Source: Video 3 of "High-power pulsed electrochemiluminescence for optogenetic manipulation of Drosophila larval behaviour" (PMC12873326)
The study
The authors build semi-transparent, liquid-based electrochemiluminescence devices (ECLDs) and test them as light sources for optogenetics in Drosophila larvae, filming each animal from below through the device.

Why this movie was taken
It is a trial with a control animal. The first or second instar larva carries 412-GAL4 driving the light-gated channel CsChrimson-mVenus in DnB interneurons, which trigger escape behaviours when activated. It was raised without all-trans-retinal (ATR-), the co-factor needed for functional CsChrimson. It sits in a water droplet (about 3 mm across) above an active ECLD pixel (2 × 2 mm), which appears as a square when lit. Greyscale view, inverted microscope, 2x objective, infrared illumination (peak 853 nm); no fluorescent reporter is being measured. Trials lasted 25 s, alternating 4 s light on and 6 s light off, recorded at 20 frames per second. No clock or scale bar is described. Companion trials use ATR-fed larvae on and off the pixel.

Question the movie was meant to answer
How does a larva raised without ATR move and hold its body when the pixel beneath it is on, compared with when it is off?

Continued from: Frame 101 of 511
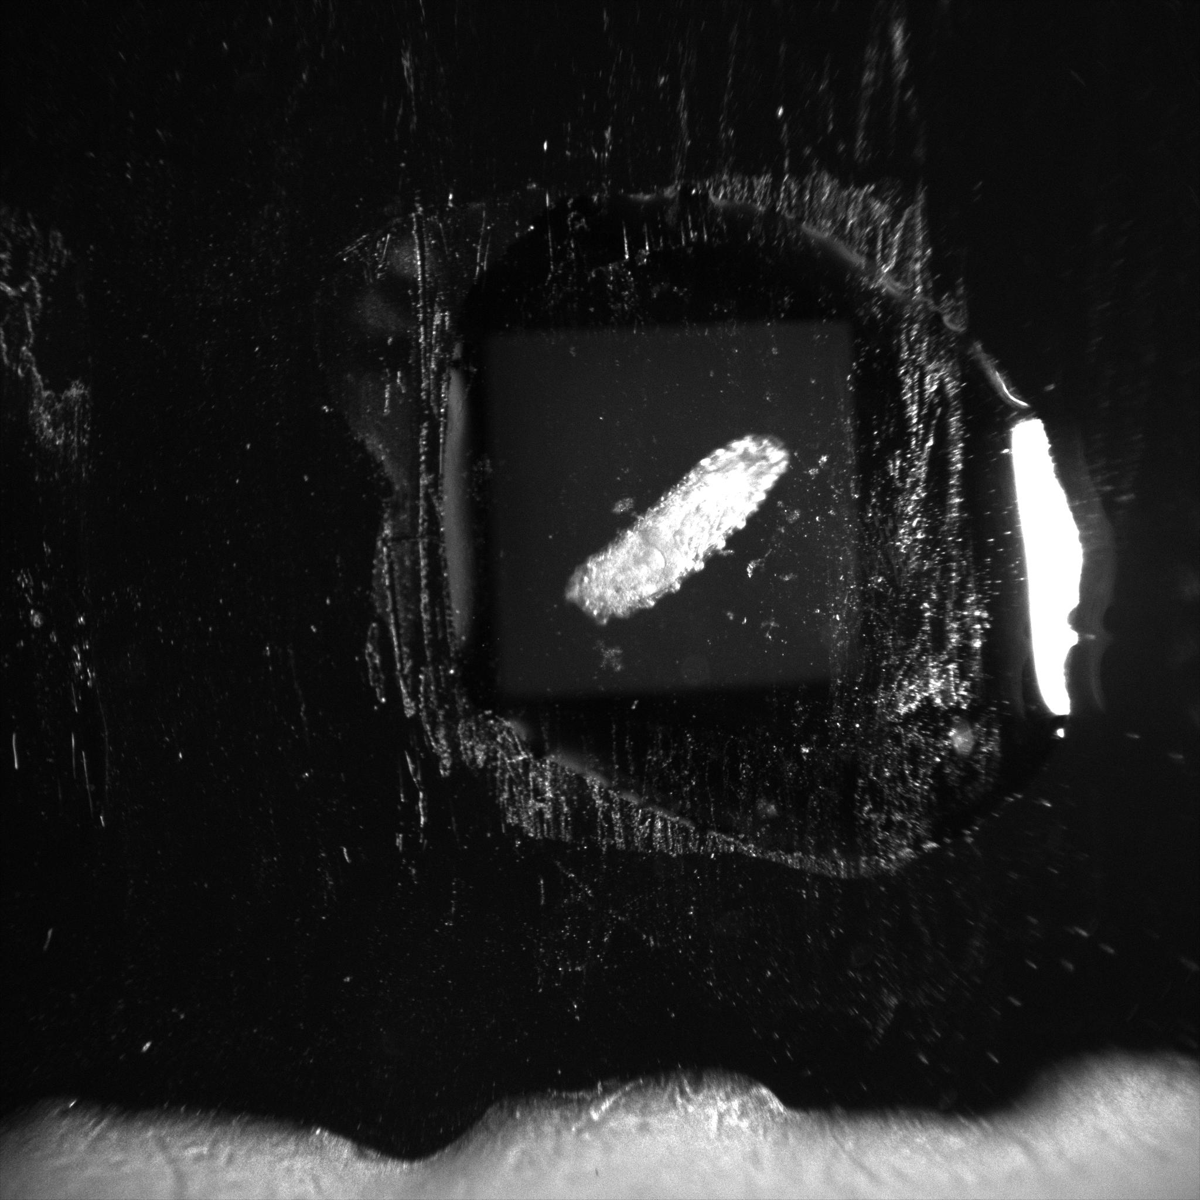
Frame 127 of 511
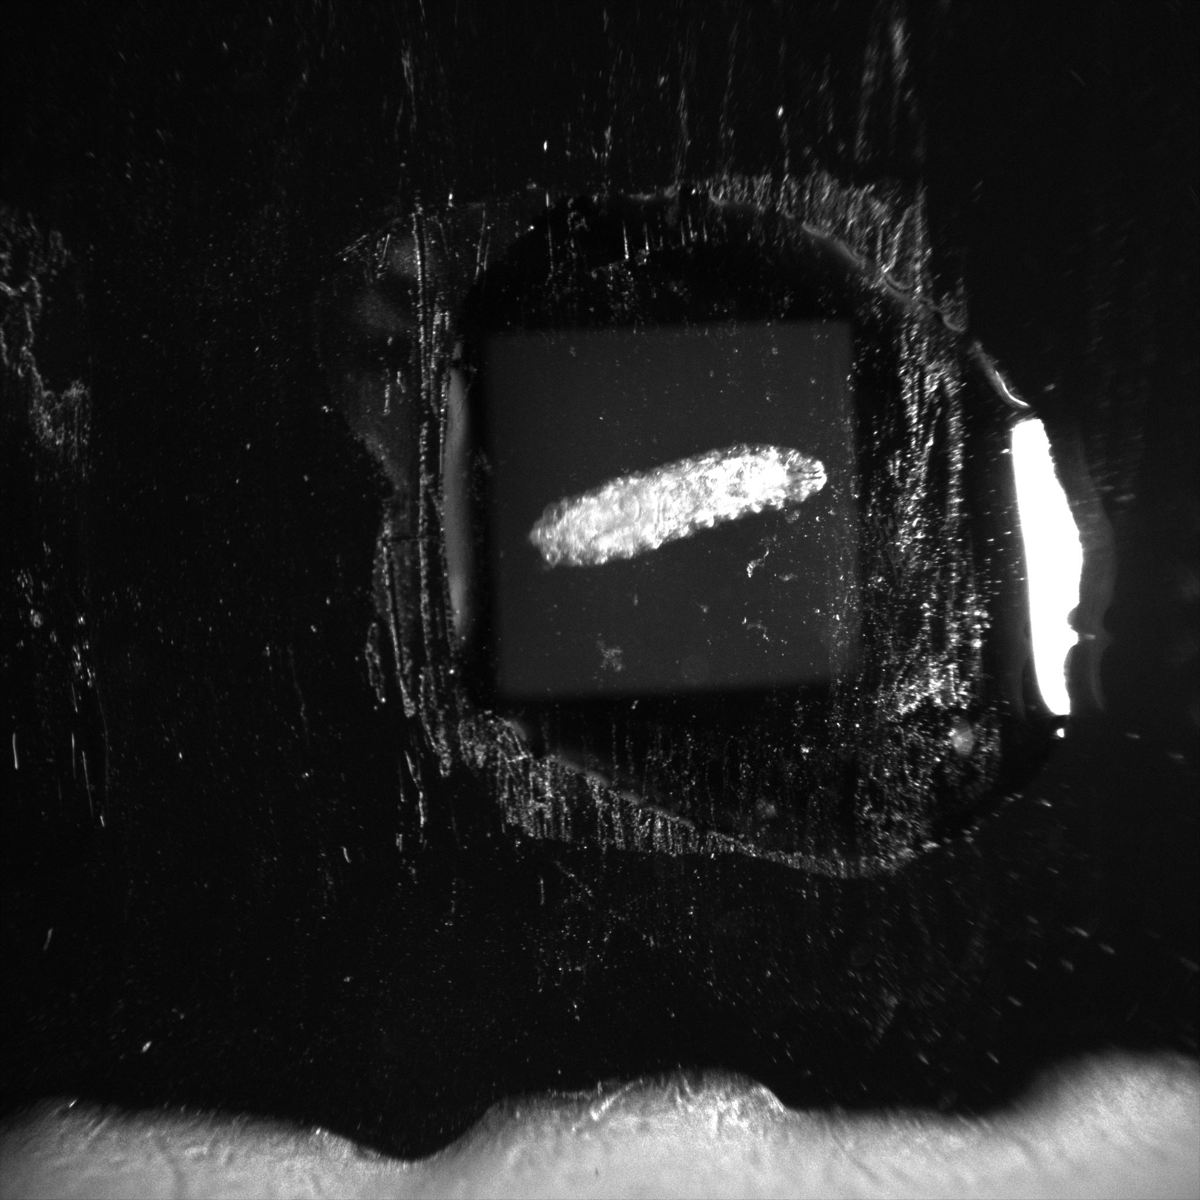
The larva stretches and turns under the light instead of curling, so the first 1.3 s of the pulse gives no sign of DnB-driven escape. Over the first 0.45 s the body lengthens by about 13%, almost all of it in the front third while the rest of the trunk stays in place, then holds near 1.65 mm while remaining only gently curved. It probably relaxes its longitudinal muscles while circumferential muscles and fluid pressure push the front segments out. Levelling into the focal plane could add to the apparent length.

The upper end narrows into a tapered tip with dark internal streaks that fit mouth hooks, making it the likely head. The body also rotates by roughly 25°, pausing midway. The tail makes most of this turn, sweeping about 0.4 mm sideways, and the middle shifts by less than half as much. This is pivoting, perhaps exploratory, rather than crawling.

There has now been time for a prompt motor response, and its absence fits largely non-functional CsChrimson without retinal. Because extension began before onset, a light effect on stretching or turning cannot be established from this pulse alone.

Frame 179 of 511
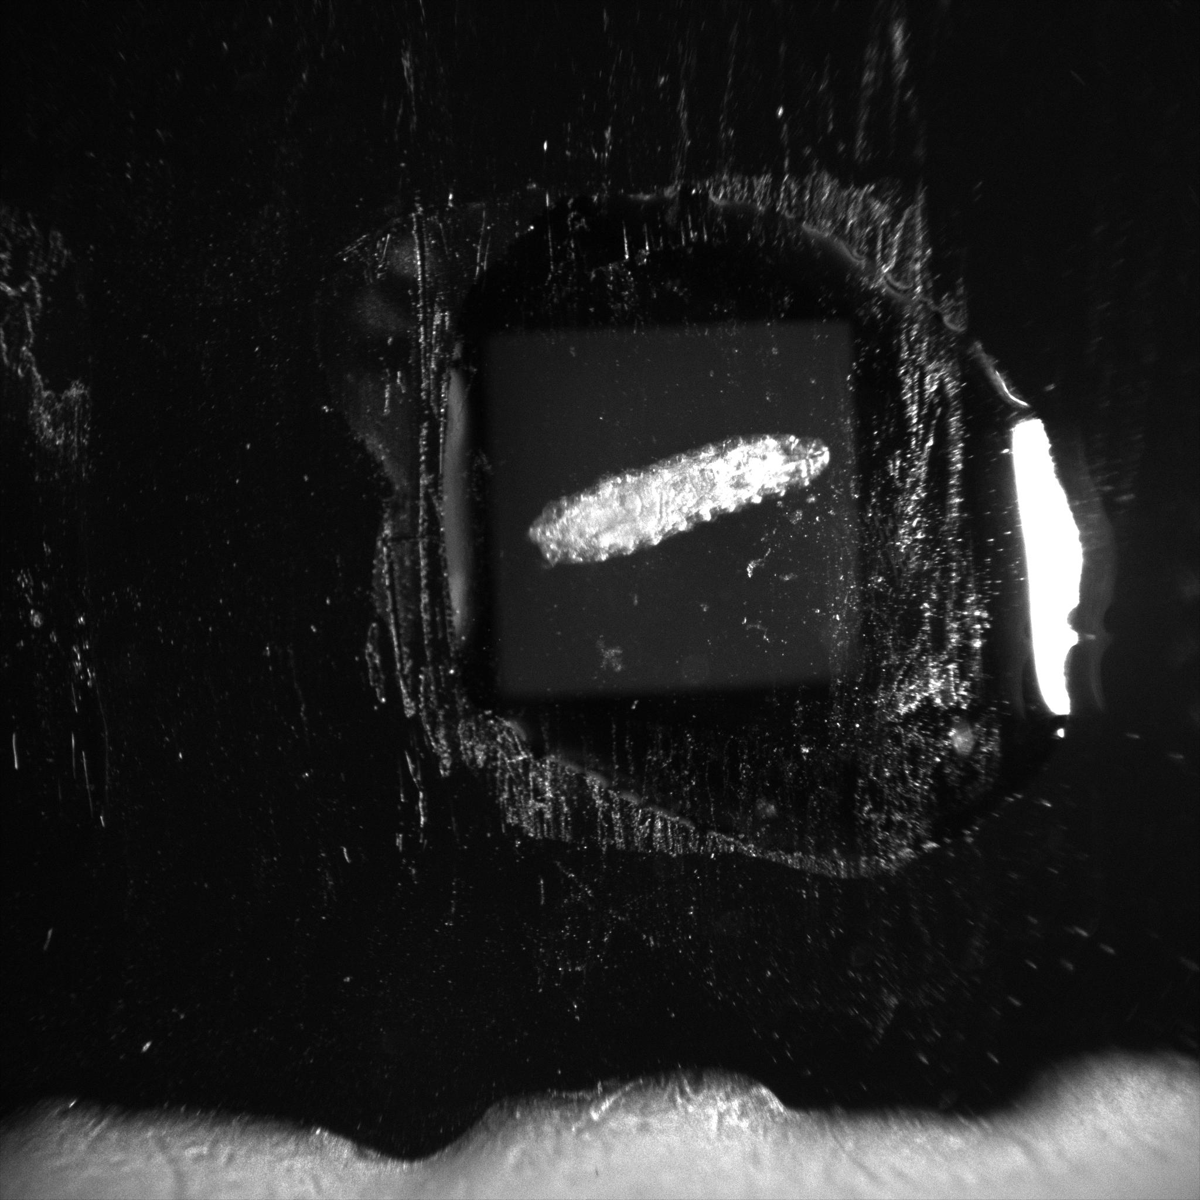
The larva bends its rear half once under continuous light, then straightens again with the pixel still on, so it does not enter a lasting escape posture. Around 7.1 to 7.6 s the tail swings about a quarter of a millimetre toward one flank and looks blunter, making a shallow C while the head end stays nearly in place. Longitudinal muscles in the posterior segments of that flank probably contract. The end-to-end distance falls by only about 6%, and by about 8.0 s the animal is straight and tapered again, then nearly still.

This bend begins well over a second into the pulse and is no stronger than the light-off bends, so it is probably spontaneous; a weak, delayed light effect cannot be excluded from one pulse. No complete roll can be followed, and the row of repeating body-wall bumps ends along the same flank. By about 8.9 s, almost the whole first pulse has passed without sustained bending or net crawling, strengthening the case that CsChrimson is largely ineffective without retinal.

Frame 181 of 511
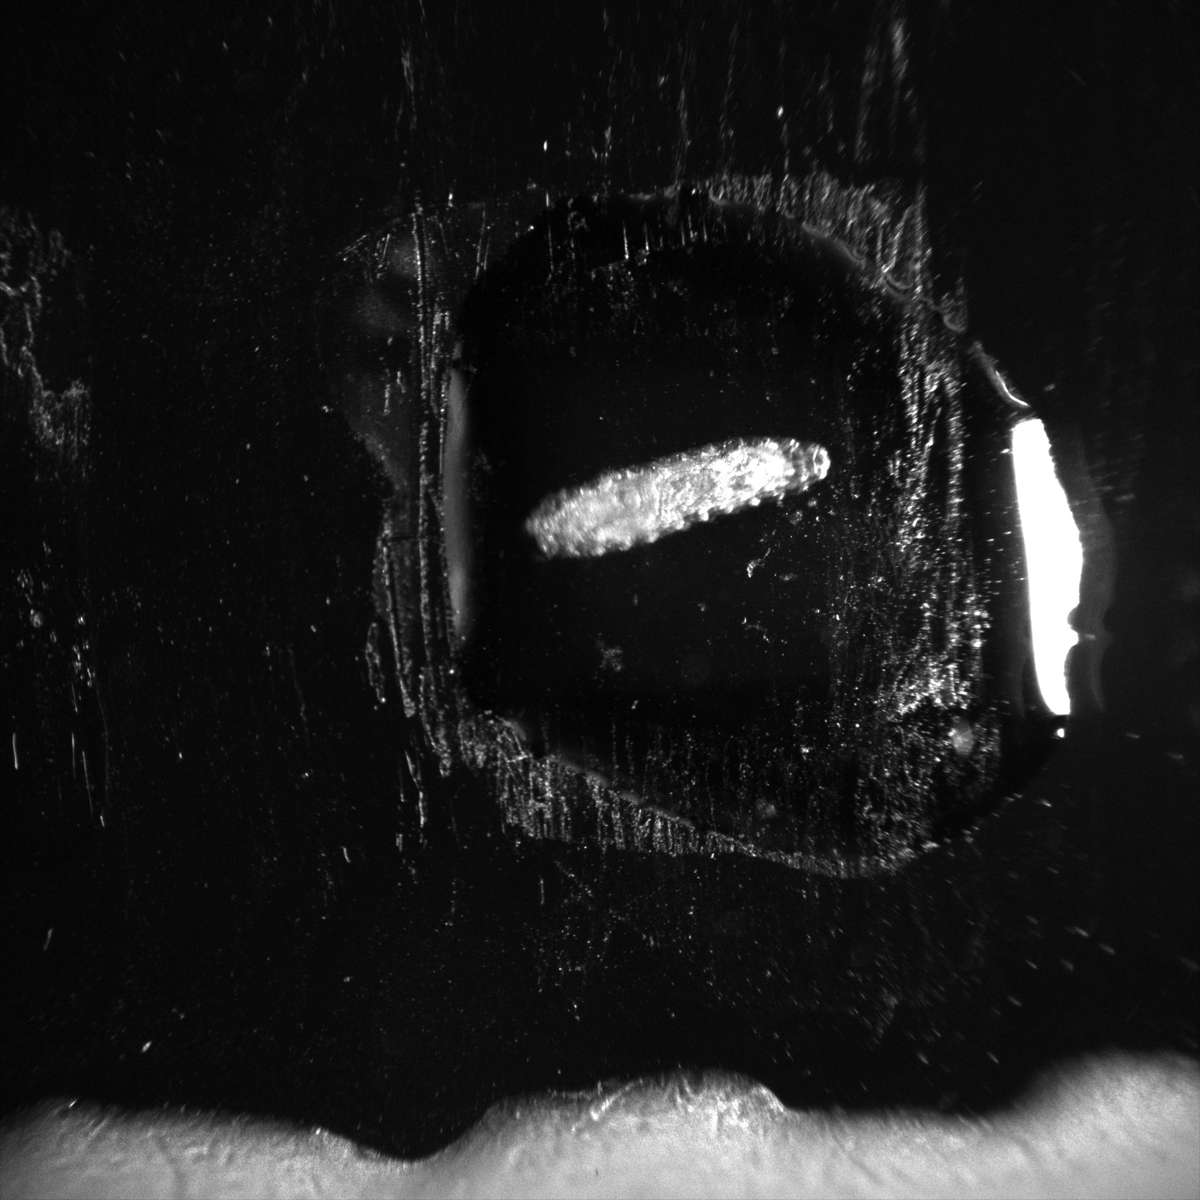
The larva stays extended as its first pulse ends at about 9.0 s, with no bend to release. The square disappears between the last two frames, after about 4 s on. In an animal with functional CsChrimson, darkness would let the channels close and remove their drive from the DnB neurons. Here retinal is lacking, so little drive was probably present to lose.

The likely tail drifts about 50 µm sideways and the body pivots by roughly 3°, without clear shortening. This shift starts while the pixel is still lit, so it is not a response to offset; slight muscle activity or passive drift could explain it. At the likely head tip, dark streaks give way to a small dark spot rimmed by bright points, perhaps mouthparts moving or tilting, though losing the pixel light also changes the contrast.

The single dark frame is too brief to test for an off response; the next 6 s will show whether ordinary bending continues.

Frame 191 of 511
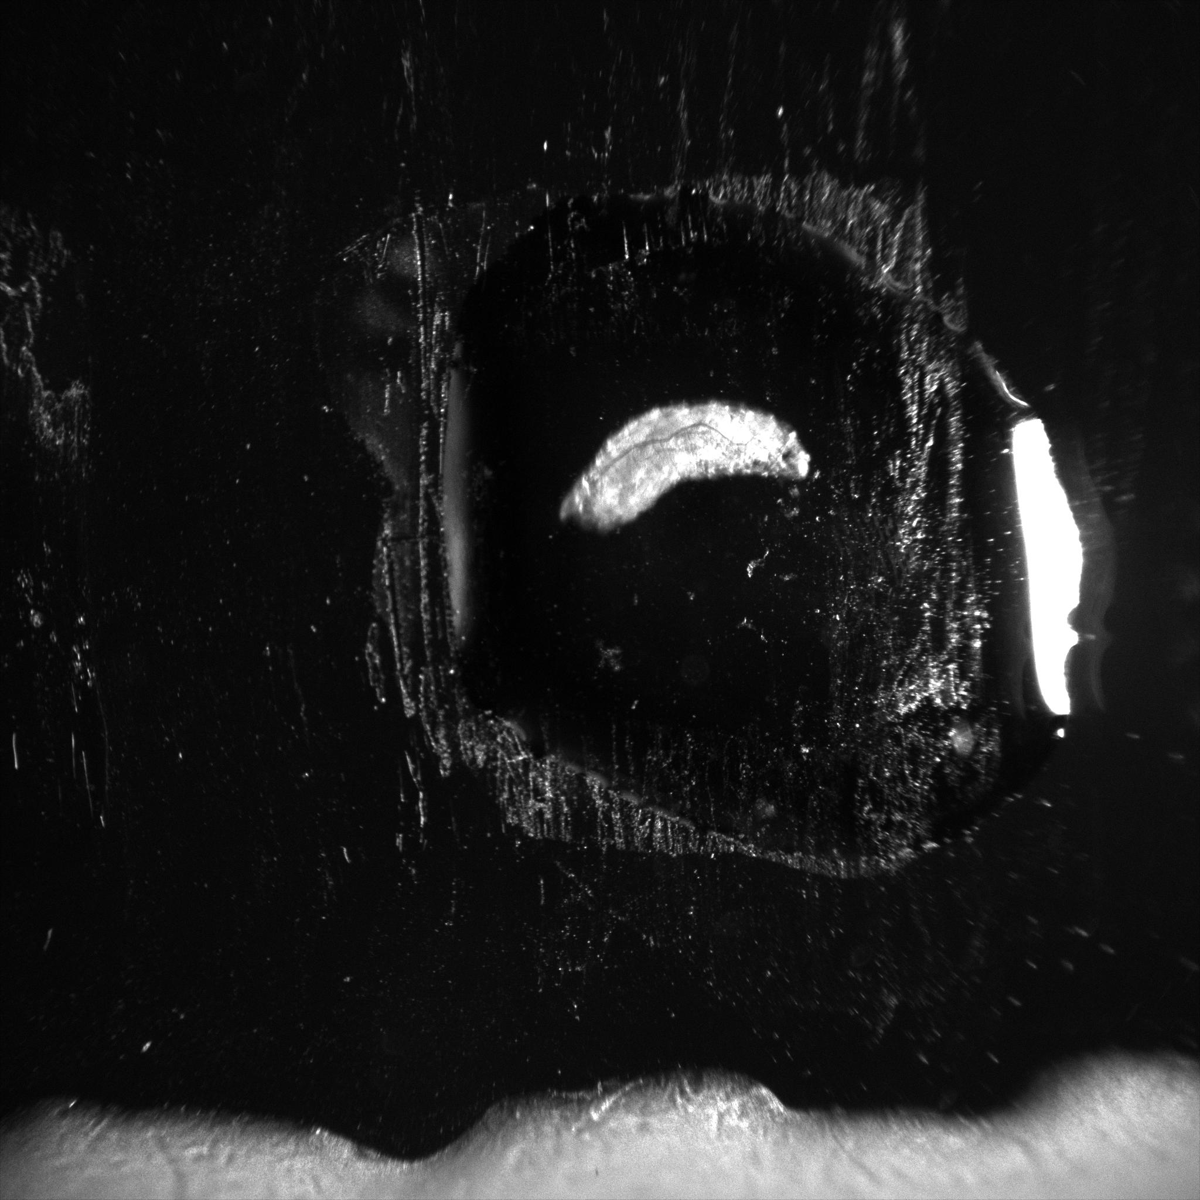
The larva curls into a clear C about half a second after the pixel goes dark, so its strongest bend around this pulse comes when CsChrimson would be closing, not opening. First it draws in its head end over roughly 0.25 s, and the tapered tip becomes blunt with dark marks that fit mouth hooks. Then, mostly within the last 0.15 to 0.25 s, the middle bows outward and both ends turn toward the same side. The end-to-end distance falls by about a fifth, partly from curvature and probably also from longitudinal muscle shortening.

The body turns partly about its long axis as it bends: the row of body-wall bumps disappears, and a thin dark line, probably a tracheal trunk, comes in from the convex flank and reaches nearly the middle of the body within about 0.1 s. In known escape rolls a C-bend starts the movement and rotation follows (PMC13615696), but no full turn is visible here.

Because similar bends preceded any light, this one is probably spontaneous; a native response to light offset cannot be excluded from one event.

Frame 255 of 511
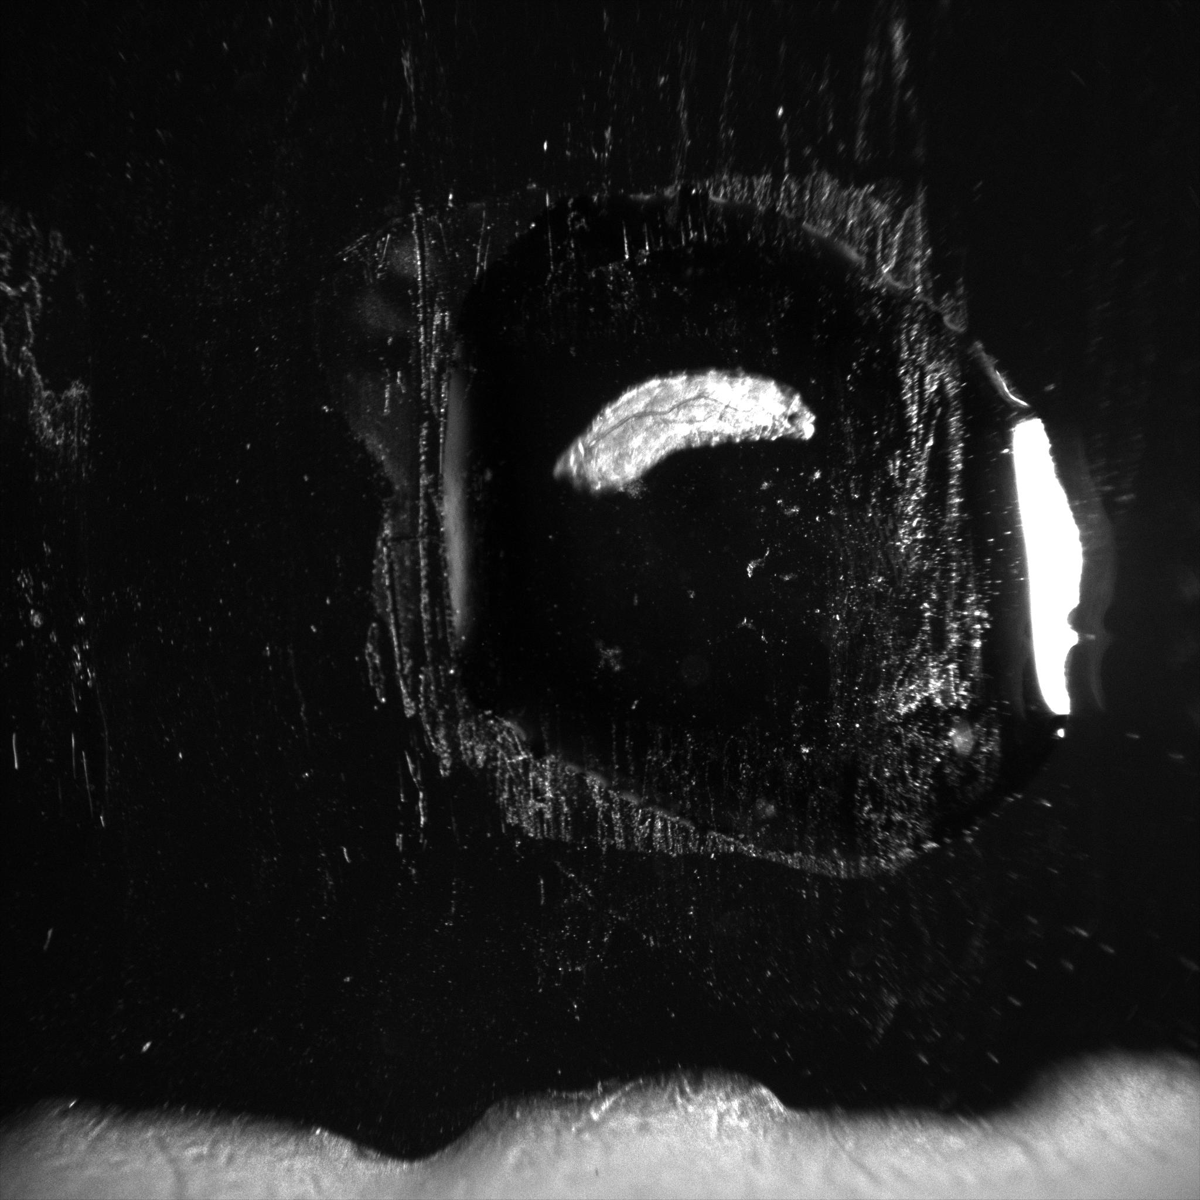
The larva completes a full cycle of bending in the dark, uncurling, swinging to the opposite side, stretching and curling into another C at about 12.7 s, so its motor circuits generate this posture without light. The rear straightens first, and turns slightly the other way, while the likely head hooks more sharply. By about 10.6 s the trunk is nearly straight but still short, with the head blurred, probably tilted out of focus. The head then swings over, and by about 10.8 s the body is bent to the opposite side as strongly as in the C before. It straightens within half a second and lengthens by about a fifth, probably as longitudinal muscles relax and body-fluid pressure extends the segments.

The new C forms within about half a second, toward the same side as before. The tracheal line slides back to the convex flank as the first C opens, disappears as the body extends, and returns from that same flank with the new C. Bending and axial twist therefore go together as back-and-forth rocking, with no complete roll.

This C comes about 3.7 s after light-off, which weakens the offset-response explanation for the earlier one. Its close return in shape and place favours spontaneous, repeated bending with little net crawling.

